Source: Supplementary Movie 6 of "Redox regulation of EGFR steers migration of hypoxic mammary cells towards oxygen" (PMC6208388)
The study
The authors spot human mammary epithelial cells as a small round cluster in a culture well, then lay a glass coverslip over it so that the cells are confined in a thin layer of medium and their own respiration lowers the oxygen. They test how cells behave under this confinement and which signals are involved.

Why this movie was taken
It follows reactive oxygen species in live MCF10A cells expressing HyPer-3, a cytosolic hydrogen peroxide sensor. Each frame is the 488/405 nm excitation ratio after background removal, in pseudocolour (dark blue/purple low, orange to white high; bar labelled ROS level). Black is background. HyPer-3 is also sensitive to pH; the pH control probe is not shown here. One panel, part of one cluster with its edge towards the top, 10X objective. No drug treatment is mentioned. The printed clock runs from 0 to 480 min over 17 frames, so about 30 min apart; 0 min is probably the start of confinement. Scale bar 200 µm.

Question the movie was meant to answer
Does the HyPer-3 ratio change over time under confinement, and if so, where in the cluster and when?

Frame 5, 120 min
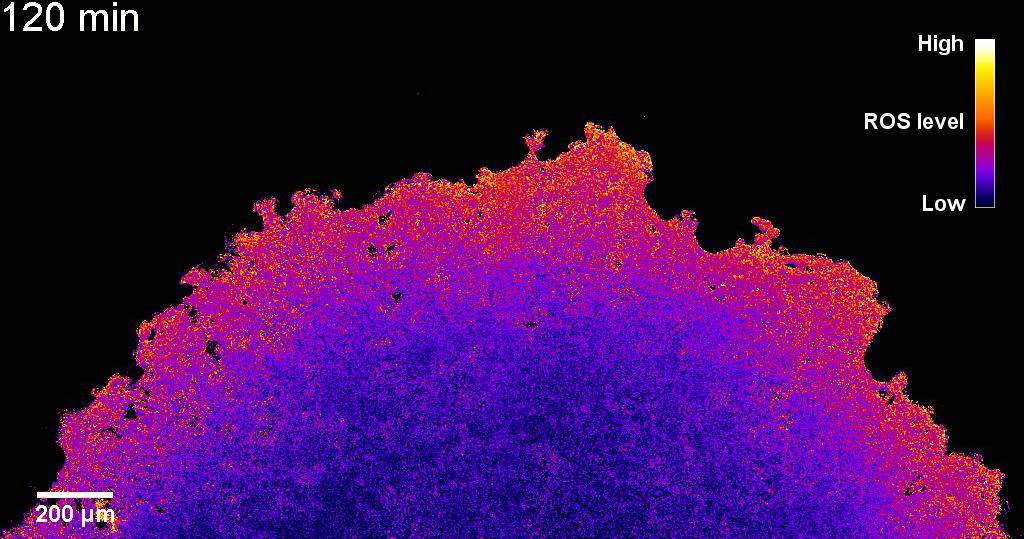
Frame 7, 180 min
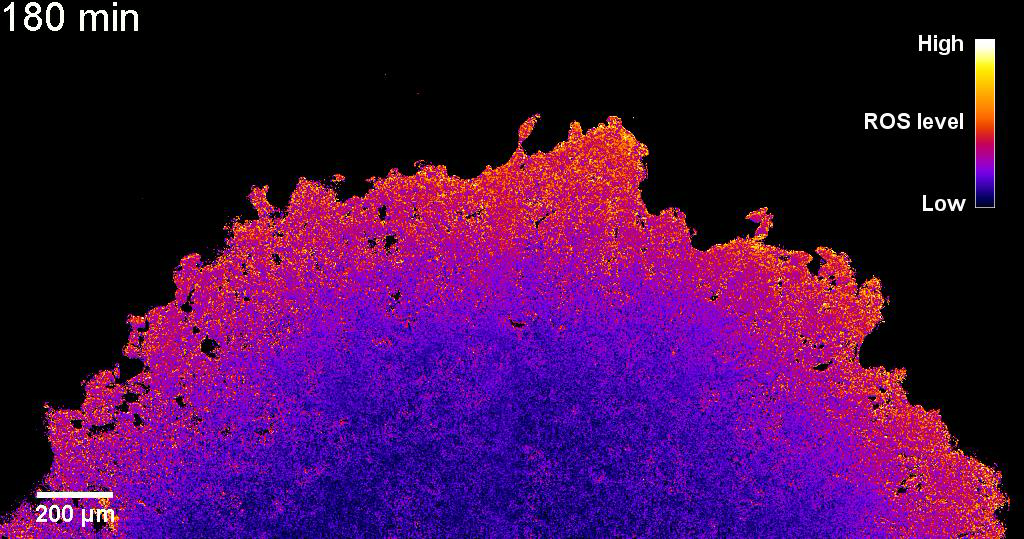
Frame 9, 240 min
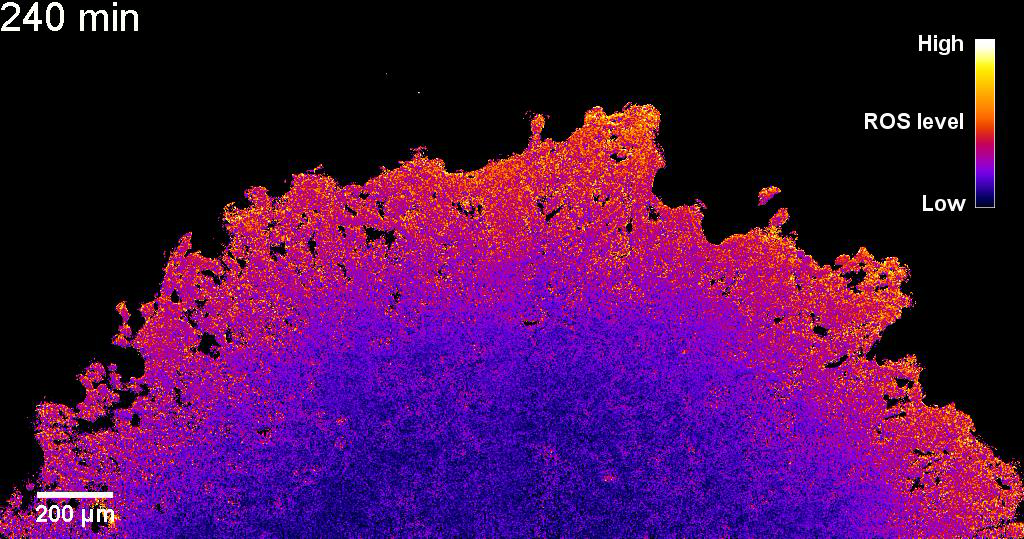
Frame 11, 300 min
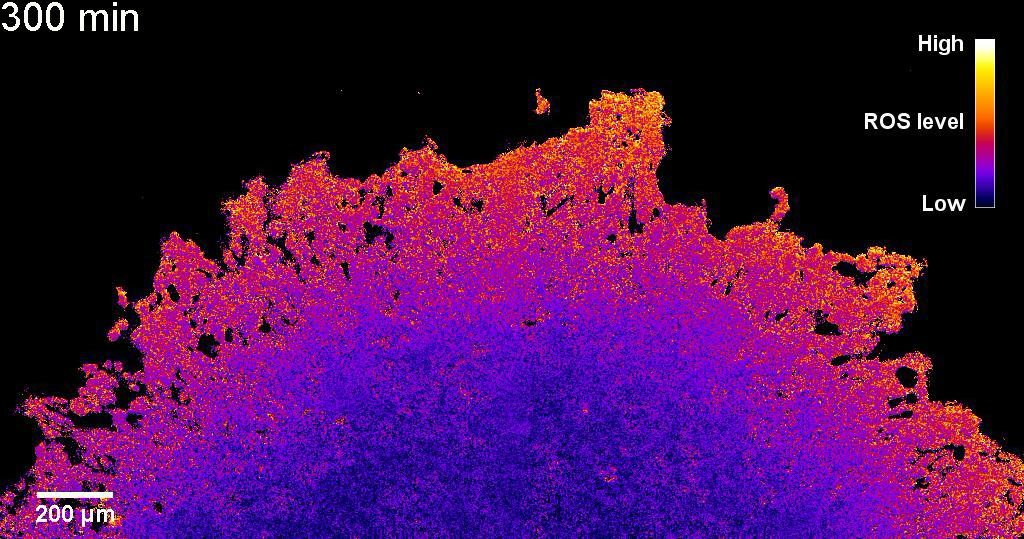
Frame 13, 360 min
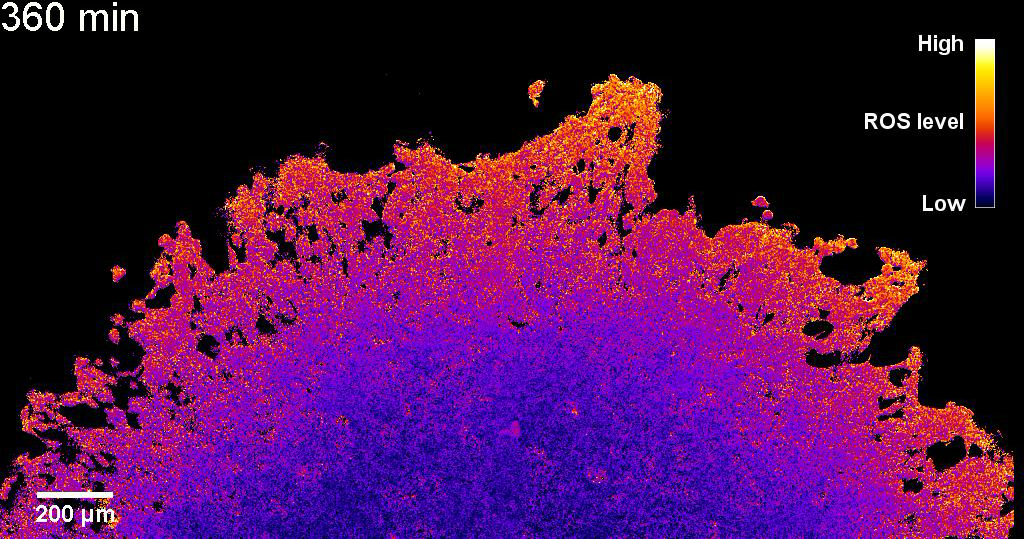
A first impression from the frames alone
The flank with the lower HyPer-3 ratio fragments most, so sensor level and loss of cohesion do not match in rank. Seen: gaps and thin bridges multiply early on the left flank, and by 420-480 min it is broken into strands, small groups and single cells. Its ratio stays below that of the right-flank tip and the tallest lobe, which keep larger coherent tips. Inference: if rising peroxide alone loosened junctions, the highest-ratio tips should fall apart first. Instead, high ratio goes with coherent advancing tips and a moderate ratio goes with scattering. Local density, traction or initial junction strength may set how the sheet breaks, while oxygen or redox state may set whether cells move. The left side also reads lower at 0 min, so uneven illumination could explain part of the ratio difference.

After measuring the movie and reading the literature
Where the sheet frays, peroxide signal isn't highest
In one cluster of breast cells starved of oxygen under glass, the left edge broke up more than the right even though its peroxide-sensor signal was lower, but around the rest of the edge the signal did not predict where the sheet broke.

The decisive tests cannot be run here: the raw channels, nuclear density, a junction marker and a second HyPer cluster are all missing. What follows describes one cluster.

Under the coverslip the HyPer-3 ratio forms an outward-rising gradient within 30 min, and the rim then stretches and tears. The left flank does tear most. Its void fraction is 0.086 against 0.041 on the right at 240 min and 0.33 against 0.23 at 480 min, under every threshold and depth tried; it has shed 16 free pieces to the right's 2. It also has the smallest late ratio rise of 21 arcs, though the arc was picked after watching.

Its ratio was lower before confinement could act, 0.31 against 0.34. With that removed, the left and right rims rise alike until 240 min, when the gaps already differ. Only later do the right tips read clearly higher. Nor do high-ratio tips stay whole: one right sector is 39% void and lobe sectors 24-30% by the end.

The broader claim fails as a rule for the rim. Only 5 of 13 low-rise sectors are high-gap, and without the left flank the correlation turns weakly positive, not significant. Baseline-corrected ratio predicts later gaps in 0 of 12 comparisons. Against my reading, once radius is removed a weak negative link remains in most tile groups, so a small effect is possible.

The ratio follows distance outward (rho 0.74-0.94). Cells that have let go read like attached cells at the same place: 10 of 18 pieces are higher, mean difference 0.003. So the sensor looks like a marker of position in the gradient. That agrees with the first reader that peroxide level does not grade tearing, but it cannot refute a threshold passed all round the rim.

Density is a candidate, untested here. In Movie 2, sparse arcs become emptier under confinement (rho about -0.8), but the unconfined control is as strong at 5 h and was -0.91 at the start, so some of this is initial sparseness persisting. Arc-to-arc differences there match the left-right one here, so chance variation is a fair account.

The paper displays this asymmetry in Fig. 4e, averages along one radius and does not discuss it. The matching pH images, Supplementary Fig. 10a, could not be opened. Six searches returned no paper making the comparison. This is a modest caution about reading the ratio as a driver of dissociation.

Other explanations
1. Uneven illumination gives the low left reading. About 60% as a contributor: left rim and left interior are both 0.31 at 0 min, right rim 0.34 and interior 0.32. Against as the whole story: tip rises after subtraction are still smaller on the left late on (about +0.08 to +0.10 vs +0.13 to +0.18). Subtraction on a display scale is not a flat field.

2. Dim cells removed with the background make false gaps. About 10% as main cause: large holes alone give 0.309 vs 0.209, and cell groups part visibly. Pixel noise at 0 min correlates with later gaps (rho 0.54, p 0.038, one of several tests), which could be dim or thin cells.

3. Low peroxide favours scattering, or high peroxide protects cohesion. About 10%: supported by the left arc and the mildly negative partial tile correlations; against, 5 of 13 sectors, and a sign change without the left.

4. Peroxide loosens junctions once past a threshold. Not excluded, about 30% and compatible with the best explanation: raw tiles show more void where ratio is higher (rho +0.23 all, +0.31 left, frame 17), confounded by radius.

5. pH. The text reports a homogeneous fall with no radial rise; left against right is not reported.

6. Chance. In Movie 2, arcs 120 deg apart differ in void by median 0.08, maximum 0.24 at about 8.5 h; here 0.10 (different reporter and resolution).

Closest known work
Nearest opened: PMC6208388 (source), same cluster, ROS rim gradient and detachment. Left as new: only a sector-by-sector comparison of ratio and gaps, n=1 cluster, mostly null.
PMC8378850 (opened, keyword passages): Dictyostelium under a coverslip; models give collective motion without cell-cell interaction; no ROS-cohesion map.
PMC9667613 (opened, keyword passages): EGFR-dependent aerotaxis in breast tumour cells; no HyPer or cohesion map in the passages returned.
PMC10307954 (abstract opening only): tests oxidative stress as the guide in Dictyostelium.
PMC3270554 (abstract only): EGFR activation disrupts adhesion; no sensor.
PMC5308746 (abstract only): added peroxide lowers E-cadherin in colon cancer cells; opposite expectation, other system.

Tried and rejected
- First threshold test gave equal left and right gaps because colour bar and clock lay inside the sectors; redone with them masked.
- Ratio as predictor of later gaps: null after baseline correction.
- Step in ratio on detachment: none, 10 of 18 pieces.
- Front advance tied to ratio: none, rho -0.36 to +0.04, 13 sectors.
- Rim-wide 'low ratio tears more': sign changes when the left is dropped.
- Drift: 2-5 px jumps, small against the sectors; no duplicated frames. Scale-bar auto-read failed; about 2.6 um/px by eye.

